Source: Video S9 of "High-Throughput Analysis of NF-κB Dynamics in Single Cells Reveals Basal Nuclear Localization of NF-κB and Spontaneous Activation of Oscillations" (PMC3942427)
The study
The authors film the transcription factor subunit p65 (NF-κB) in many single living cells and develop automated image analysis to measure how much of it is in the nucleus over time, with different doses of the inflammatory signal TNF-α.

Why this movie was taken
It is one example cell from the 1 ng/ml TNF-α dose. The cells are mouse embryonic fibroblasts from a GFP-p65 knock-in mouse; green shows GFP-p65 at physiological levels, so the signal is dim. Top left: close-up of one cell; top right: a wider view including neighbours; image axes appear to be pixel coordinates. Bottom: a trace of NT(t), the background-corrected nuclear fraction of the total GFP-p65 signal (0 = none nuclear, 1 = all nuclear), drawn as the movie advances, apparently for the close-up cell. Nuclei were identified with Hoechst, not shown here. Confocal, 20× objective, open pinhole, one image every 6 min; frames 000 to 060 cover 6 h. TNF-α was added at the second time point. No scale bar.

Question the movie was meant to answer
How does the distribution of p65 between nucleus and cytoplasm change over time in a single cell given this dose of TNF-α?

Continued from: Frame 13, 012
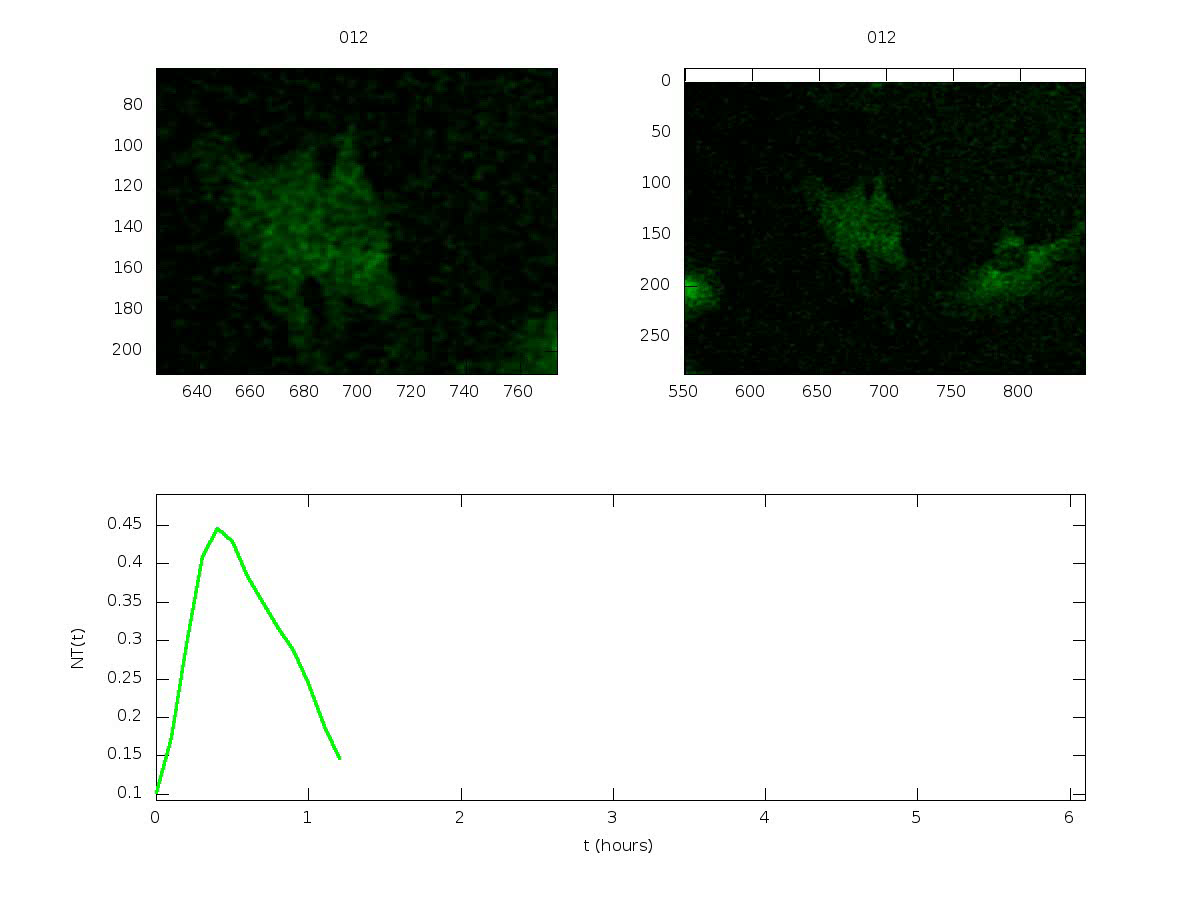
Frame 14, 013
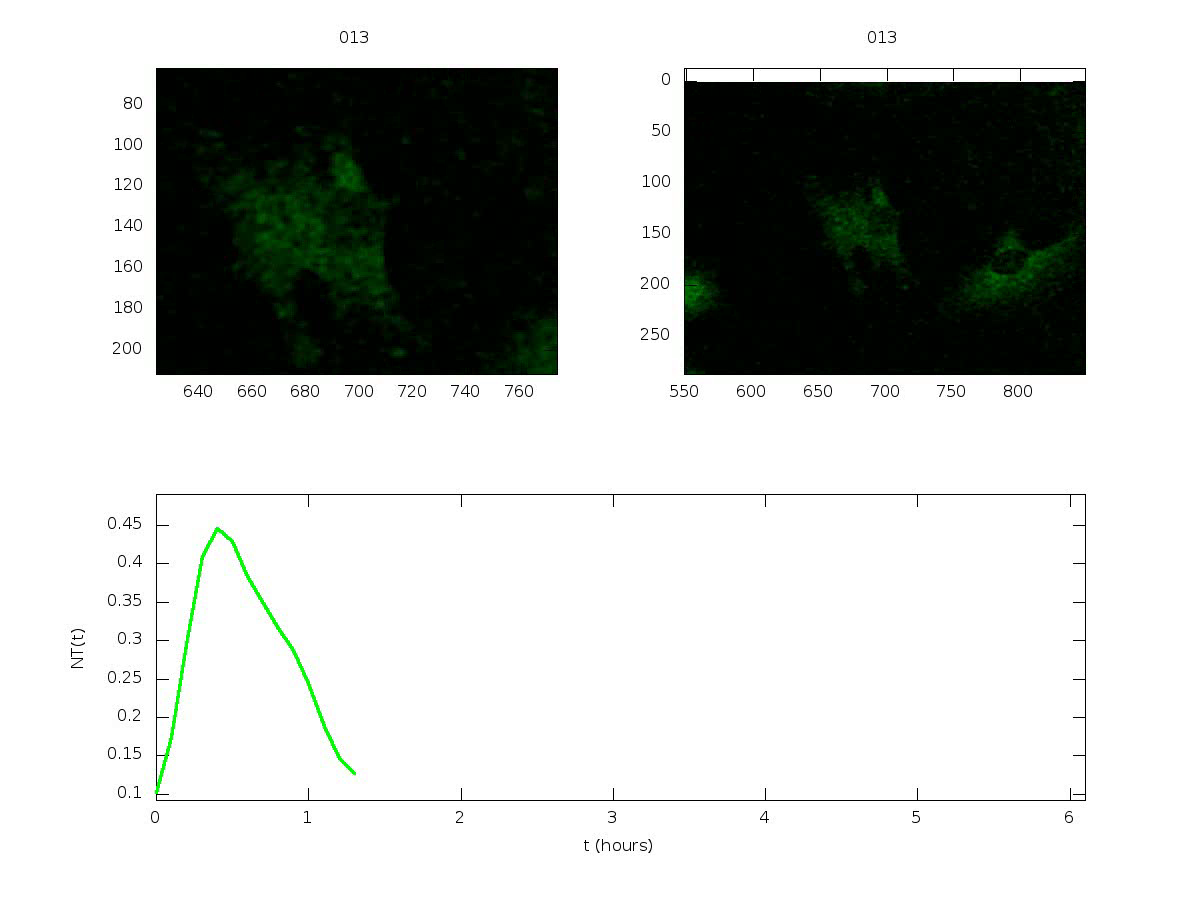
Net export of p65 is coming to an end about 72 minutes after TNF-α. NT fell only from about 0.145 to 0.125, about half the previous step, leaving the cell just above its resting 0.1. With so little p65 left in the nucleus, import and export are probably close to balance again, with new IκBα holding most p65 in the cytoplasm. Some of the remaining NT may come from cytoplasm above and below the nucleus.

The nucleus now shows as a dimmer patch beneath one brighter tip, about half as bright as the cytoplasm around it, so it is excluding p65 again, though less sharply than at rest. Its outline is incomplete and the whole image is dim.

The neighbour gives clearer support: its round dark area has sharpened and is still enclosed by p65, which favours a nucleus cleared of p65 over a closing gap at the edge.

If TNF-α is still present and IKK can be reactivated, p65 could enter again; a flat trace would suggest a single pulse.

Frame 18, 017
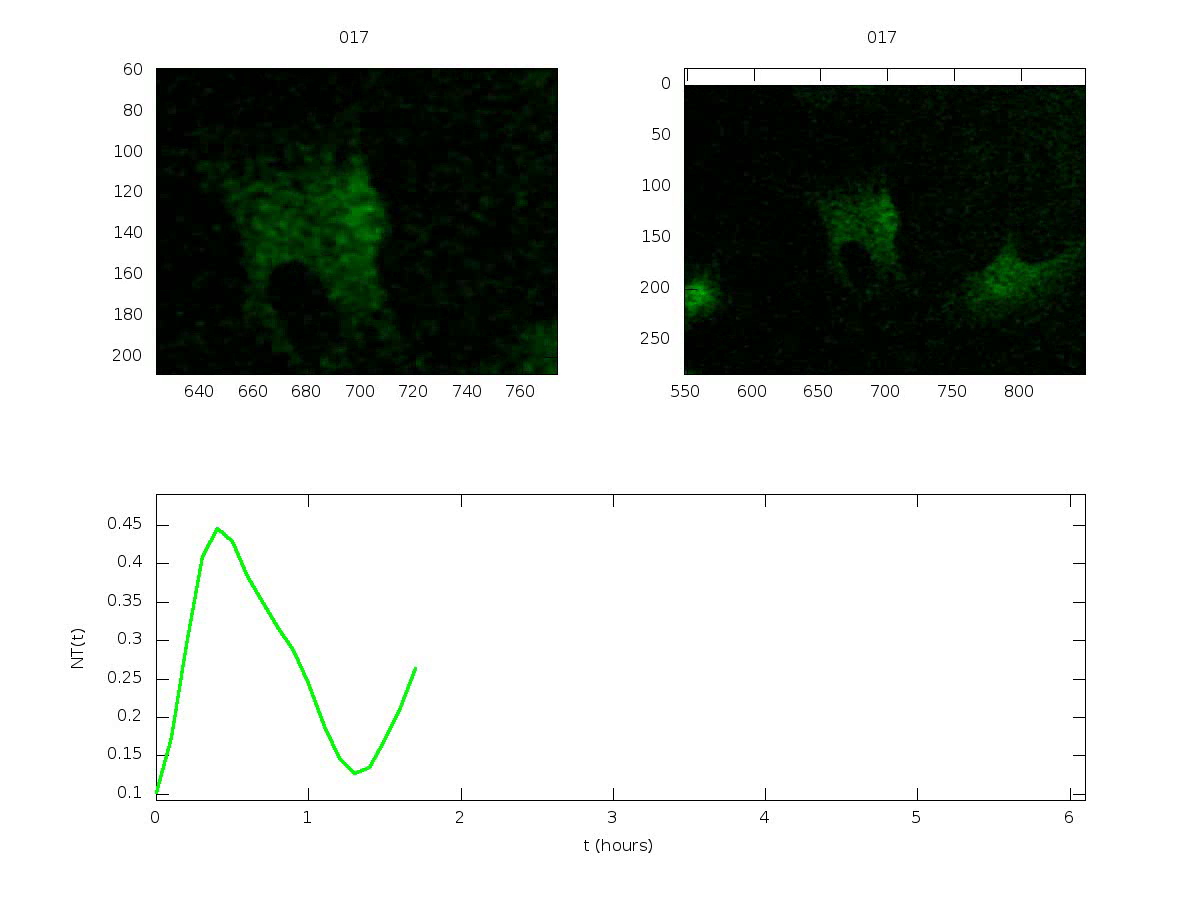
P65 is entering the nucleus a second time, so the response is not a single pulse. NT bottomed out near 0.125 at 72 minutes, barely changed over the next image, then climbed in growing steps to about 0.26 at 96 minutes. The image agrees: the dim patch beneath the tip, with a clearer rounded outline one image after 013, has filled in and is now among the brightest parts of the cell. That supports its being the nucleus, while the notch between the processes stays dark, as a gap would. The neighbour's round dark area has filled in too, suggesting that it has also begun a second entry.

Probably TNF-α is still signalling and IKK is again destroying IκBα, whose resynthesis would have slowed once p65 left its gene. The largest step is less than half that of the first entry, perhaps because A20 restrains IKK or because abundant new IκBα must be removed first. The movie shows none of these proteins.

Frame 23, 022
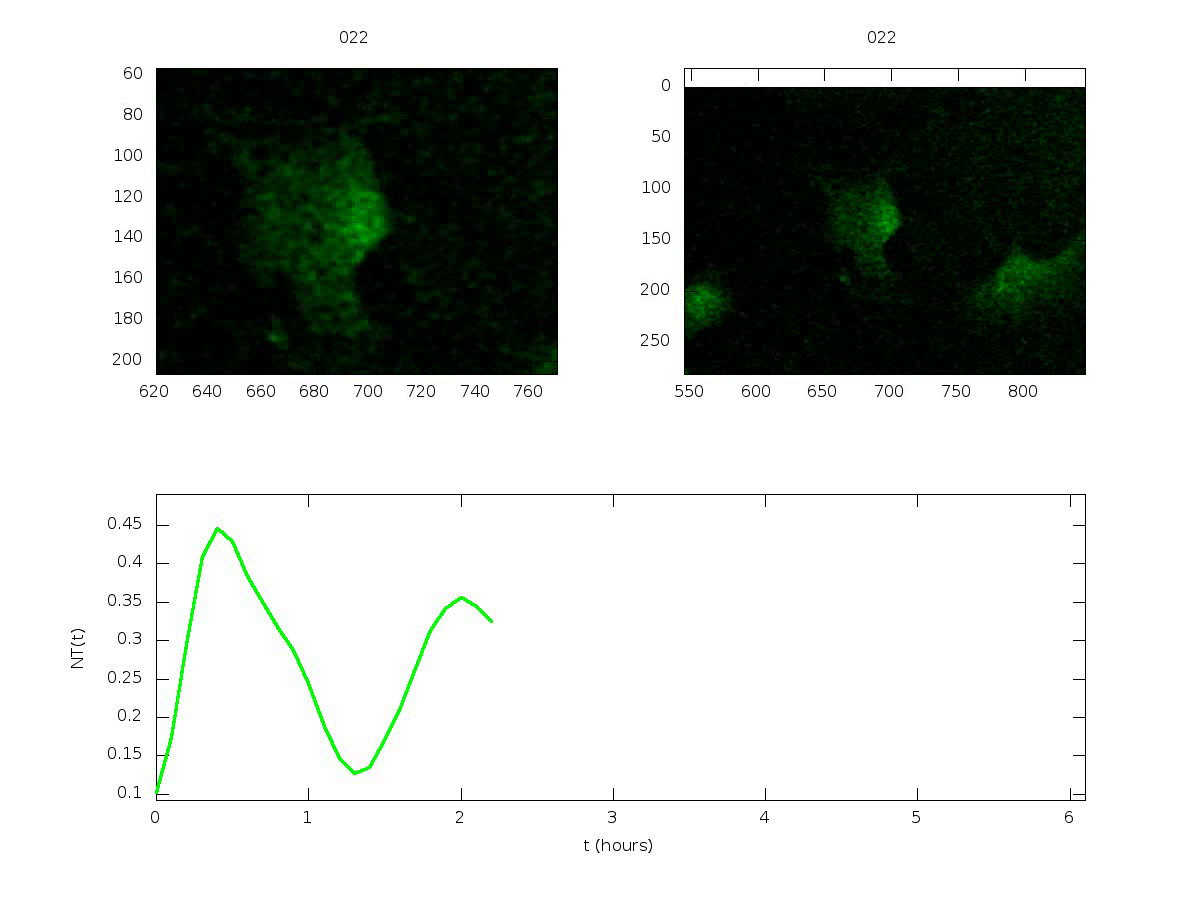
This cell has completed a second, smaller entry of p65 and is probably starting to export it again, about 126 minutes after TNF-α. NT rose to about 0.31, 0.34 and then 0.355 in shrinking steps, peaking near 114 minutes, and has since slipped to 0.345 and 0.325. The nucleus, at one edge of the cell, became clearly brighter than its cytoplasm during the rise and still is, so the turn rests mainly on the trace.

The peaks are about 96 minutes apart. The second rise, from the trough, is about two thirds as large as the first and took longer, which fits weaker IKK activity, perhaps through A20, or more IκBα to remove. The repeated overshoot and reversal is what delayed feedback by resynthesised IκBα would produce while TNF-α persists, though neither is shown.

The cell is also withdrawing one thin process, which could slightly alter NT. The neighbour stays brighter centrally, but its nuclear outline is too vague to time its peak.

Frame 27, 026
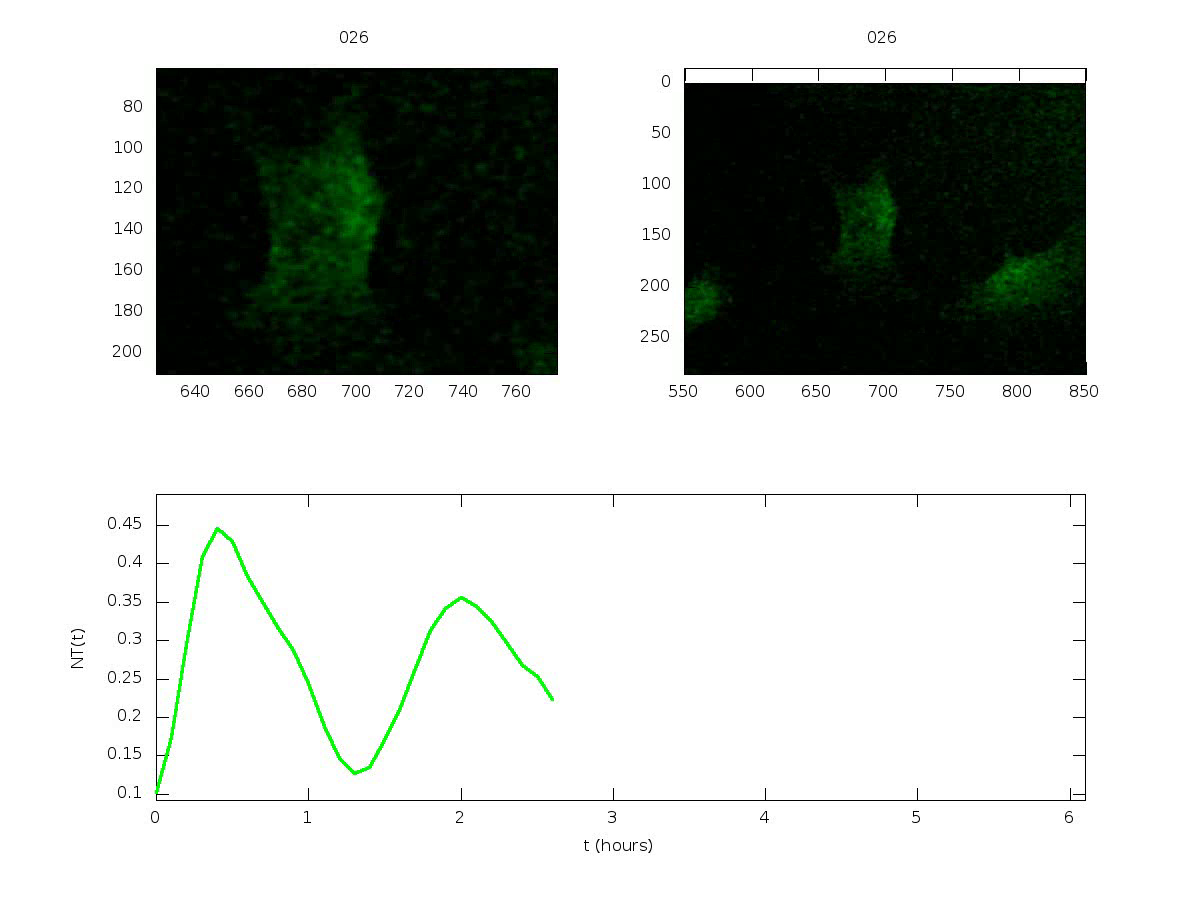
This fibroblast is exporting p65 a second time, confirming the turn suspected at 022. NT has fallen at every image, from about 0.325 to 0.22 at 150 minutes after TNF-α, and the nucleus at the cell edge has faded from about twice to about 1.4 times the brightness of the cytoplasm around it. The one smaller step, to about 0.25, was followed by a larger one, so it is probably measurement variation.

Nearly three fifths of the second rise has been reversed in 36 minutes, close to the proportion of the first rise lost in the same time after its peak. Fewer p65 molecules are moving, but the relative timing is similar, as expected if a second round of IκBα synthesis again drives export; IκBα itself is not seen.

The cell has also drawn in its lower process and become a compact, concave-sided body, which may affect how NT is measured. The neighbour is still brighter at its centre, so its export cannot be confirmed.

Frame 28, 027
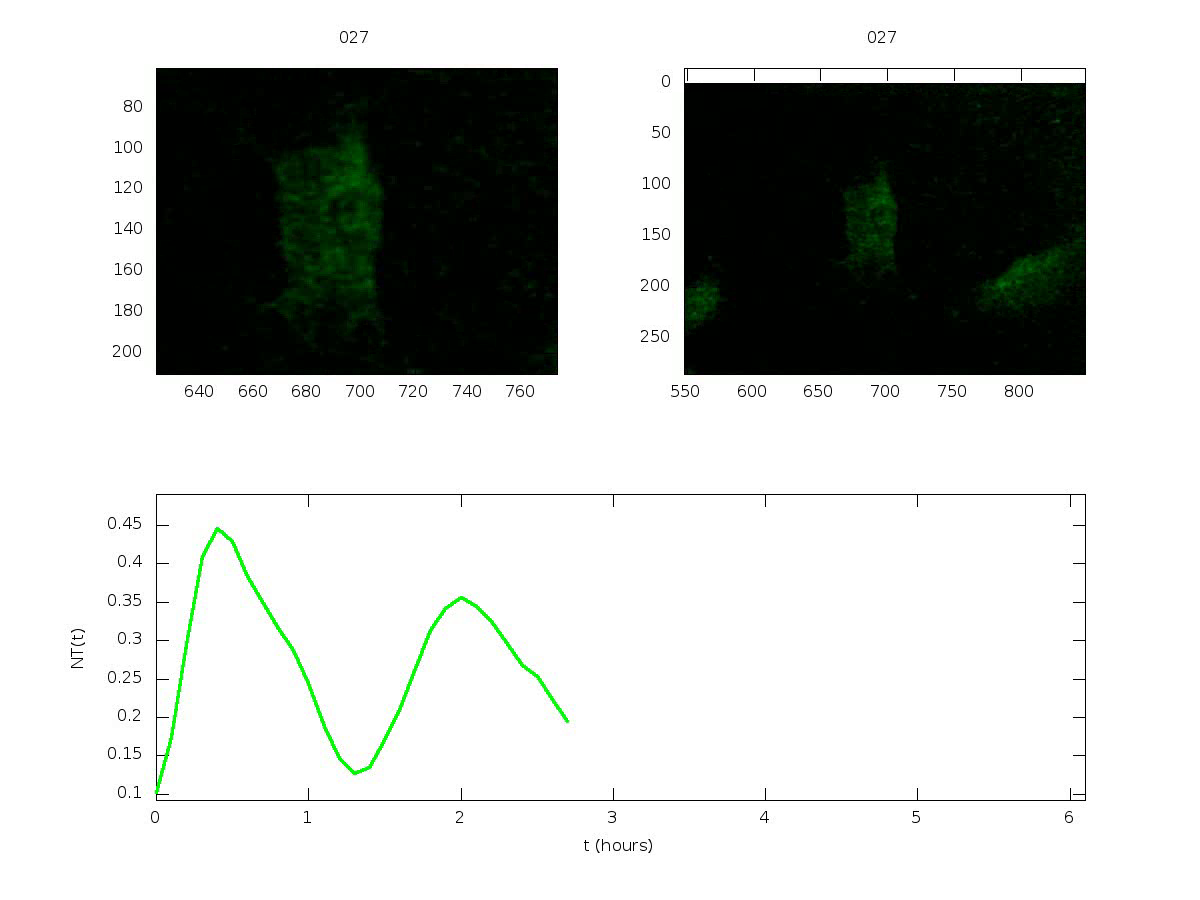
The fibroblast is still clearing p65 from its nucleus, about 156 minutes after TNF-α. NT fell from about 0.22 to 0.195, a step about as large as the last, so roughly 70% of the second rise is now reversed, again close to the first pulse at the same interval after its peak. Because less p65 remains to leave, a steady pace means that export per molecule is rising or import is falling. Accumulating IκBα, with IKK activity weakening, could probably do both.

Where the nucleus was brightest at the cell edge, p65 now surrounds a small dark round patch. This may be the nucleus starting to exclude p65, but the patch is small, the signal is dim, and it could be a vacuole or noise; it needs to persist and enlarge to count as the resting dark oval.

The whole image has dimmed for the moment. Allowing for that, the neighbour is still brightest at its centre and shows no sign of export.

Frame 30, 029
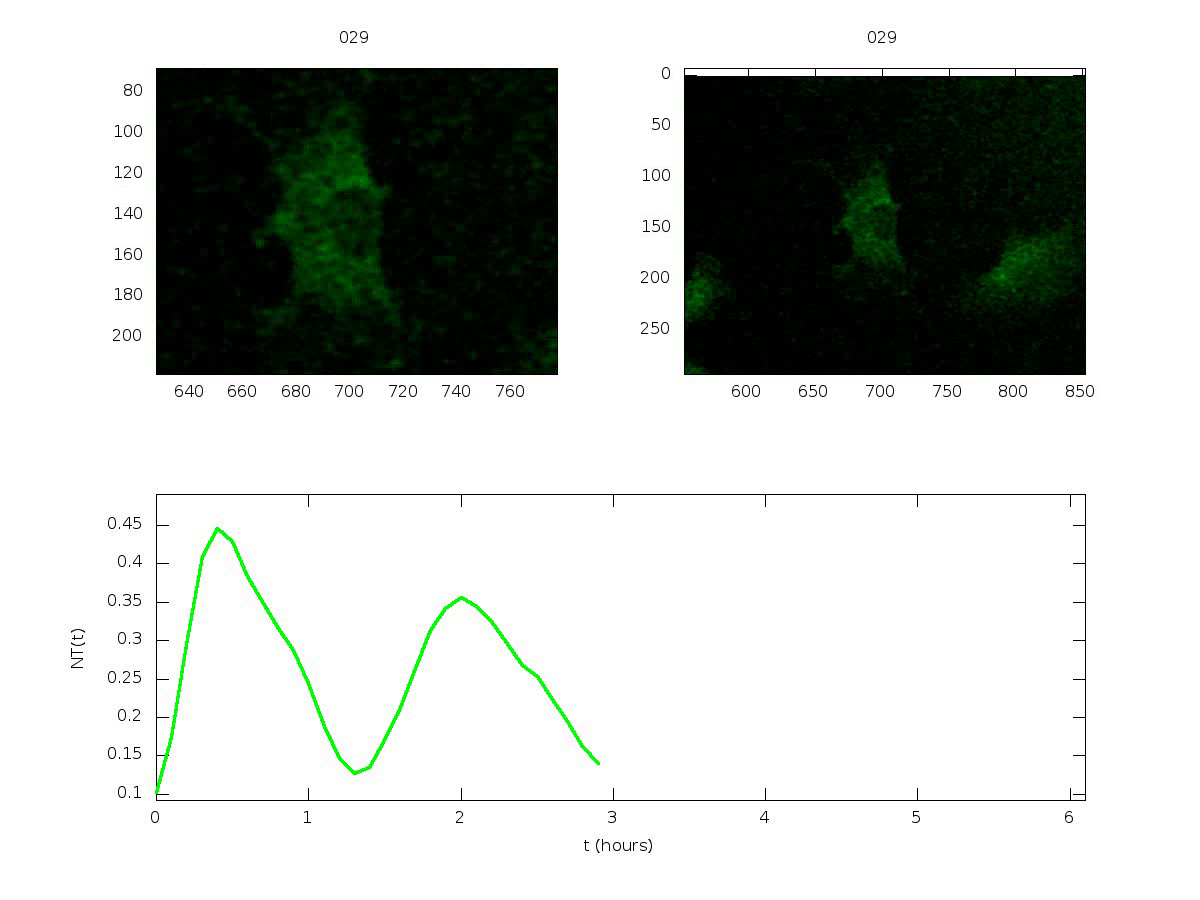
The fibroblast has nearly finished its second export of p65 and is back close to its resting distribution, about 168 minutes after TNF-α. NT fell from about 0.195 to 0.16 and then 0.14, with the last step smaller. The small dark patch at 027 has grown over two images into a rounded oval at the cell edge, rimmed by p65 and a little over half as bright as its surroundings. That persistence and growth favour a nucleus excluding p65 over a vacuole or noise, so image and trace agree, as in the first trough.

About 93% of the second rise has been reversed 54 minutes after its peak, matching the first pulse at its trough. The smaller pulse thus kept its timing, which fits a delay set by making new IκBα rather than by how much p65 entered. IκBα has probably recaptured most p65. If IKK remains active, a third entry could follow.

The neighbour is still brighter centrally, so its phase differs or cannot be read.

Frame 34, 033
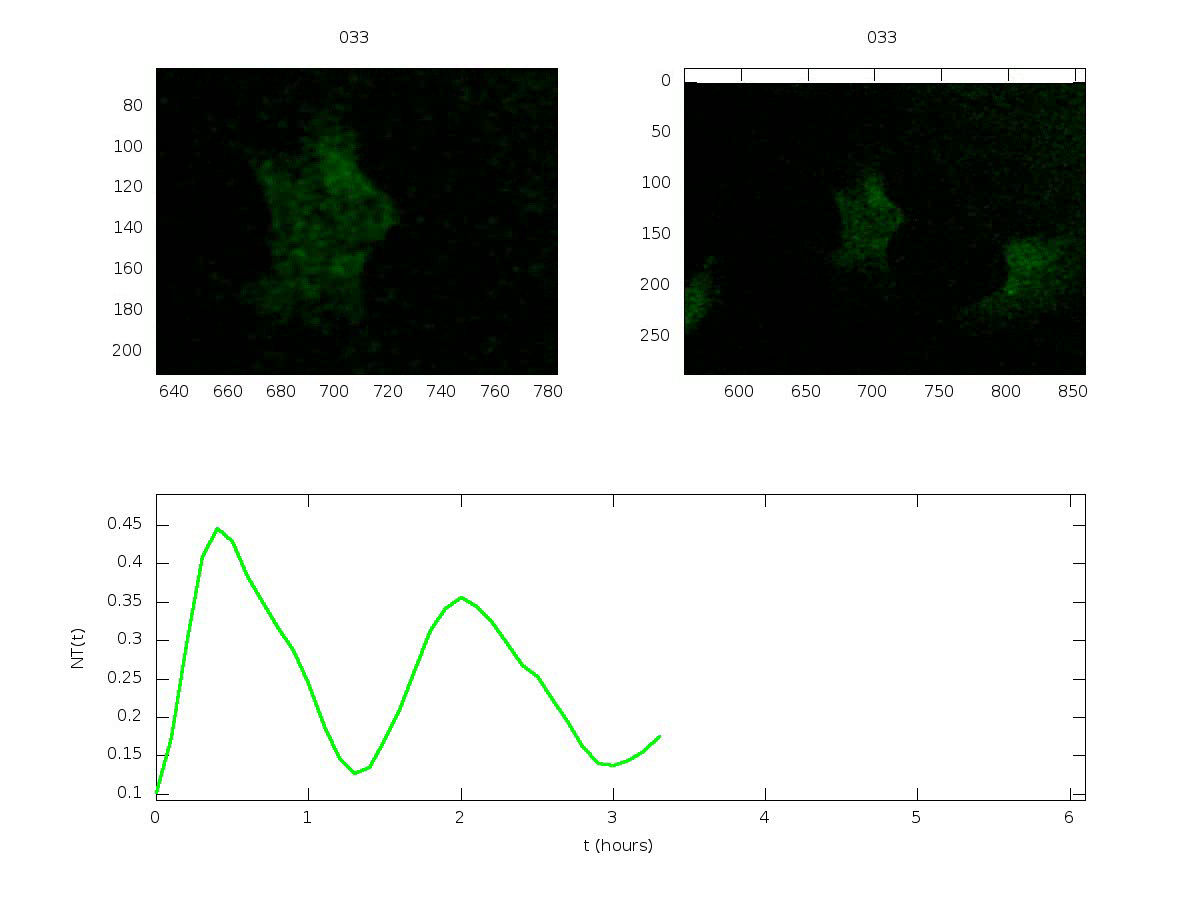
This fibroblast is beginning a third entry of p65, still small, about 192 minutes after TNF-α. Its second export ended at 174 minutes with NT near 0.137, and NT has since risen in growing steps to about 0.143, 0.155 and 0.175. The oval nucleus at the cell edge excluded p65 through the trough and has since partly filled in, from about 0.6 to 0.8 of the brightness around it, as that edge bulged outward. It is still the dimmer compartment, so entry has only begun.

The troughs are about 102 minutes apart, close to the 96 minutes between peaks, so the rhythm is holding. Entry is slower, however: three images after the trough NT has gained about 0.04, under half the gain at that stage last time. Probably IKK is again removing IκBα, but more weakly, perhaps because of A20 or falling TNF-α.

The neighbour has become concave-sided, and its nucleus cannot be made out, so its phase is unknown.

